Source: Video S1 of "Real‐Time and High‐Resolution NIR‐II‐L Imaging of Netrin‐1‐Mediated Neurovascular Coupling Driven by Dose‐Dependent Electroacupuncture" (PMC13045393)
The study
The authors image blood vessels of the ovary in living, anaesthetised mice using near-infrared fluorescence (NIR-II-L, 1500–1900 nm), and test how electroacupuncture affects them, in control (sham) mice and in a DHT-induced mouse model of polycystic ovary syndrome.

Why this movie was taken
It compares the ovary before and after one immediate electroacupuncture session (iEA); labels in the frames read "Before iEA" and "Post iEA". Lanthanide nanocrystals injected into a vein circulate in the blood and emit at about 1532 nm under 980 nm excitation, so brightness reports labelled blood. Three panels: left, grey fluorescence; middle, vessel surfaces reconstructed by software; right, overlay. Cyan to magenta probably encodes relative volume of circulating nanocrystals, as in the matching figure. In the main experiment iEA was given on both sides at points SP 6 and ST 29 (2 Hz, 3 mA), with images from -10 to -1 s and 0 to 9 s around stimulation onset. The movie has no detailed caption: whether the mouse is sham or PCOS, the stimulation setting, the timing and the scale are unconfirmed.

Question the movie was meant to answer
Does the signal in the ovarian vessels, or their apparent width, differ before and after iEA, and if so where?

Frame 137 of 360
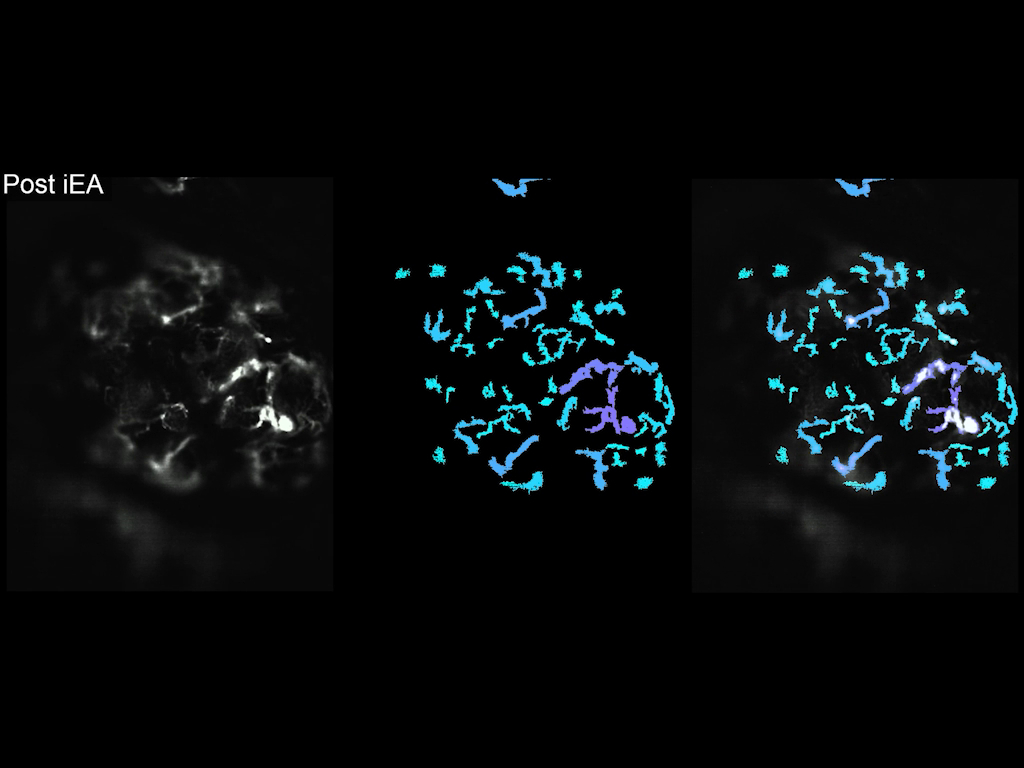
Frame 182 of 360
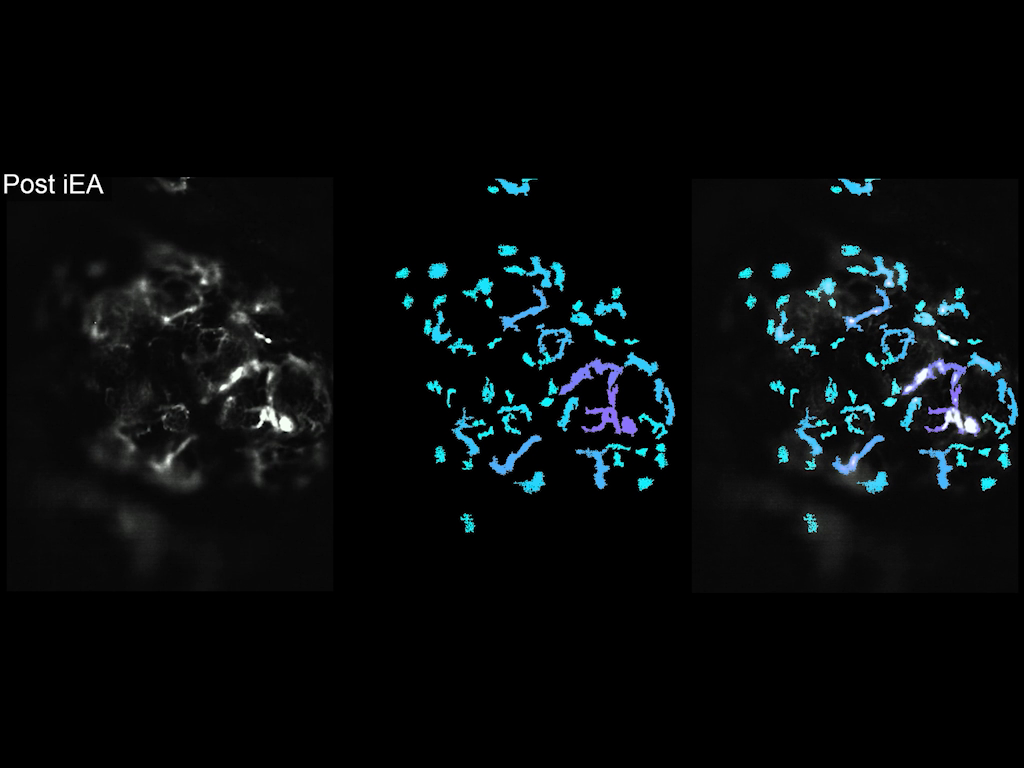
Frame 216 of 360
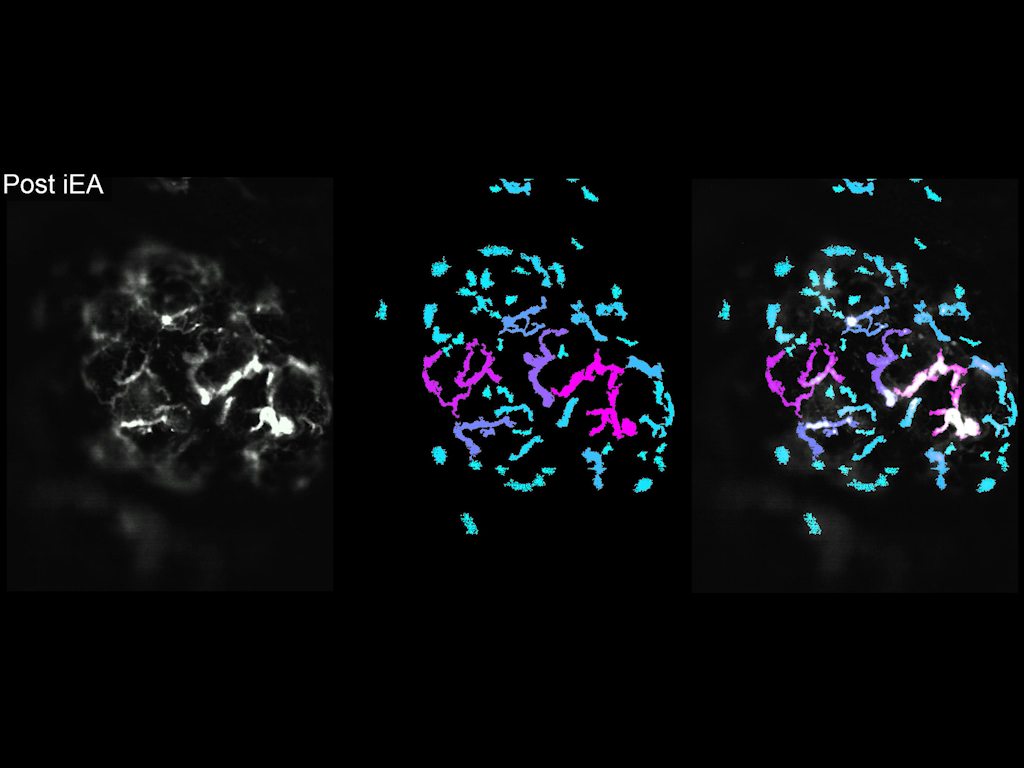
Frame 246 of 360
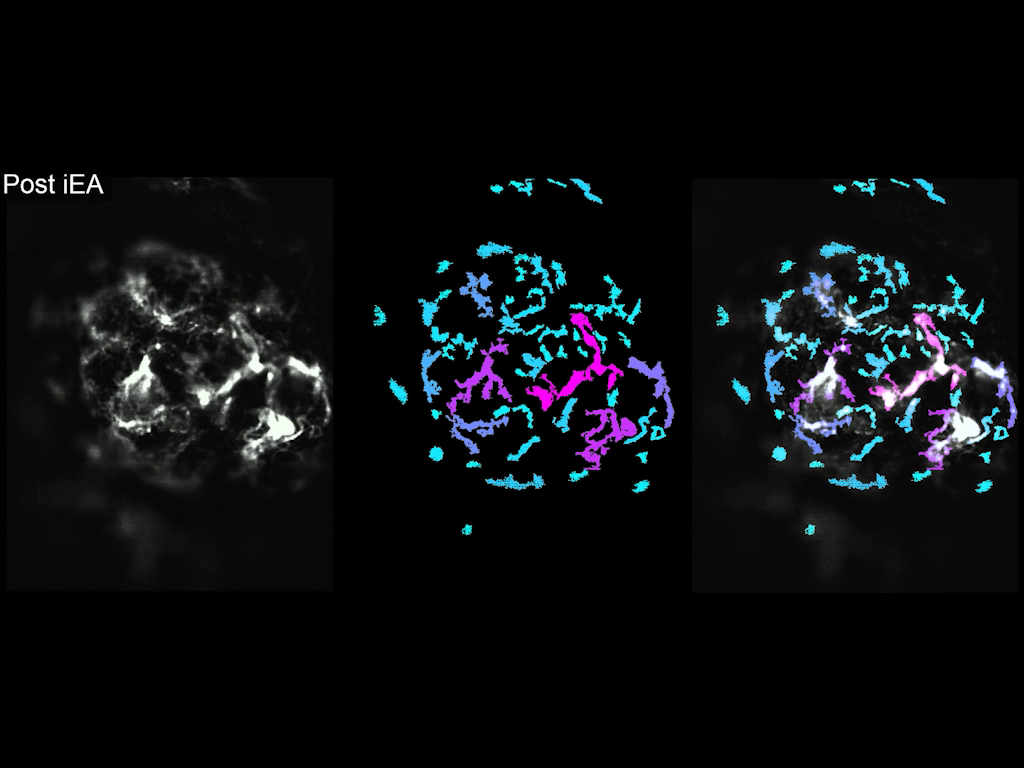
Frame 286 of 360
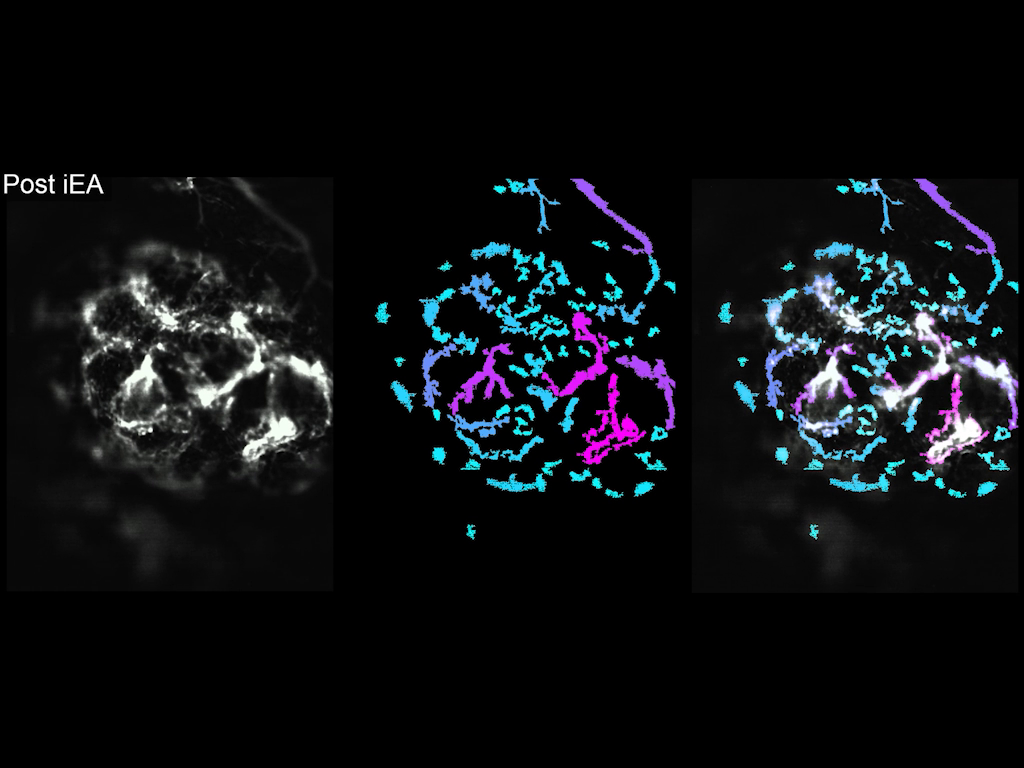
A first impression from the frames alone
Delayed, sustained, ovary-restricted rise in labelled-blood signal after the label change. Seen: the first view after iEA matches the last sharp baseline view within a few per cent. Signal rises from about frame 172 in the trunk and from about frame 186 across the organ, reaching about three and a half times the baseline mean by the end with no clear plateau. Diffuse tissue outside the ovary stays flat. Baseline depth shifts altered the total by only about a tenth, apart from a brief motion-smear dip of about a sixth. Known: low-frequency electroacupuncture can raise ovarian blood flow in rats through sympathetic nerves. Inference: the lag and lack of plateau would suit progressive arteriolar relaxation better than an instant reflex, but slow movement of the ovary toward the surface could give the same curve. The label switches at about frame 136 of 360, so the post section is longer than the pre section if playback is constant. It may therefore not be the symmetric window described in the background.

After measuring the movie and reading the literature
Ovarian vessels brighten late after electroacupuncture, unevenly
In the single movie, after the label changes to "Post iEA" the ovary's blood signal stays flat for about ten images and then climbs to just over three times baseline, but unevenly: of eight vessel regions measured five rose (one of them outside the ovary), two did not change and one fell, and the movie cannot tell whether vessels filled with labelled blood or became easier to see.

The tests that would settle the cause are missing: no unstimulated recording, no fixed-depth reference, no time stamps, and one movie of one ovary. What follows is a description with a ranked guess.

The ovary does brighten after the label changes to "Post iEA", and it does so late. The 360 frames hold about 74 distinct images, 28 before and 46 after frame 137. For roughly ten images nothing rises beyond baseline variation; the total then climbs to 3.3-3.4 times baseline without a clear plateau. Empty tissue stays flat, so laser power and display gain are excluded. The field is the same on both sides of the label, although it moved about 9 pixels sideways at the change.

Two parts of the claim fail. A branching vessel outside the ovary, nearly absent at first, gains about 40-fold. Nor does the organ brighten evenly: of eight regions measured, five rose, two stayed level and one fell by half. The median baseline-bright pixel gains only 16%, and 61% of the gain lies in pixels that were dim before.

Arterioles already full of labelled blood should mainly widen and brighten. Instead the trunk, a lower-left bed and the off-ovary vessel rise at different times. I infer that vessels holding little labelled blood filled, or that hidden vessels became visible. I favour filling at about 40%, over depth, focus or fluid change at about 35%. The optical case is serious. Sharpness rises with the signal. The off-ovary vessel narrows as it brightens, and its integrated signal doubled as it came into focus at frame 325, falling only a tenth when focus returned. That focus excursion also removed 38% of the total, far more than the first reader allowed. Water absorbs in this band. Against optics alone, a two-fold focus effect is small beside 40-fold, and a uniform film cannot give ratios from 0.54 to 40. Arteriolar relaxation is untested: the trunk is clipped and no arteriole was identified.

The paper already reports the main effect: about 65% more signal volume, maintained during stimulation and reversible. The movie's reconstructed surface reaches 1.7 times baseline. The paper calls the rise immediate, and Fig. 2d steps at time zero; here there is a lag and ramp, nearer to Fig. S3. At 500 ms exposure the lag is at least about five seconds if images are consecutive (inference). Earlier rat work linked low-frequency EA to higher ovarian flow through sympathetic nerves. What is left as new is the delay and unevenness in one movie, too little to read as a vascular mechanism.

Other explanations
1. Movement, tilt, focus change or thinning of fluid over the ovary (about 35%).
For: ~9 px shift at the label change; sharpness rising with the signal; the off-ovary vessel narrowing as it brightens and doubling in area on entry to the focus excursion; a 38% change of the total from that excursion; a fading region. Water absorbs in this band (PMC8463572).
Against: a 40-fold area rise is far more than the two-fold focus effect measured; the area fell only 10% when focus returned; baseline images at several focus positions never showed this vessel; a uniform film cannot give ratios from 0.54 to 40. Missing test: fixed-depth reference.

2. Progressive arteriolar relaxation alone, the first reader's preference (about 13%).
For: lag, ramp, trunk gain, gradual Fig. S3 curve.
Against: the trunk is clipped; most gain is in formerly dim pixels; a vessel outside the ovary joins in; no vessel was identified as an arteriole. It could act upstream of filling. Missing test: unsaturated diameters.

3. Tracer not yet equilibrated, or a second injection (about 10%).
For: staggered arrival and a late off-ovary vessel.
Against: baseline drifts 1.12, 0.87, 1.05, 0.97 instead of rising; Methods describe one injection and stabilisation. Missing test: injection time.

4. Gain, laser or display change (<2%): backgrounds flat, regions diverge.

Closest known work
Nearest: PMC13045393 (source, opened in part): same experiment; reports an immediate, sustained perfusion rise. Left as new: only the lag and the uneven pattern including one off-ovary vessel, in one movie.
PMC1175857 (opened, passages): states that low-frequency EA increases rat ovarian blood flow as a reflex through ovarian sympathetic nerves; same direction; no vessel-level imaging in those passages.
PMC4276811 (opened, passages): stimulating the ovarian nerve plexus narrows rat ovarian arterioles (25 to 19 um) and lowers flow, with similar time courses; opposite sign.
PMC7273926 (abstract opening only, not opened): 4 weeks of EA, innervation and vascularity in cleared ovary; chronic, not live.
PMC8463572 (opened, passages): water absorption attenuates and reshapes NIR-II images; supports the optical rival; not ovary.
Searches for ovary filling angiography and live ovary imaging found nothing closer.

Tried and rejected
- Gain or laser drift: rejected, empty backgrounds flat.
- Splice to another field at the label change: views match at 0.98 after a ~9 px shift, so same field.
- Pure refocusing of the off-ovary vessel: judged insufficient for 40-fold, but not excluded as a contributor, because its area doubled (607 to 1241) on entry to the focus excursion.
- Travelling front along that vessel: inconclusive; 10% crossing 266 at the top edge, 255 midway, 260 lower; half crossing 305-324.
- Trunk diameter: not trusted because of clipping.
- Pre-label values of the fixed regions in a check are not shift-corrected and were not used.
- Unaligned whole-image correlation was misleading because of the shift; replaced by aligned correlation.

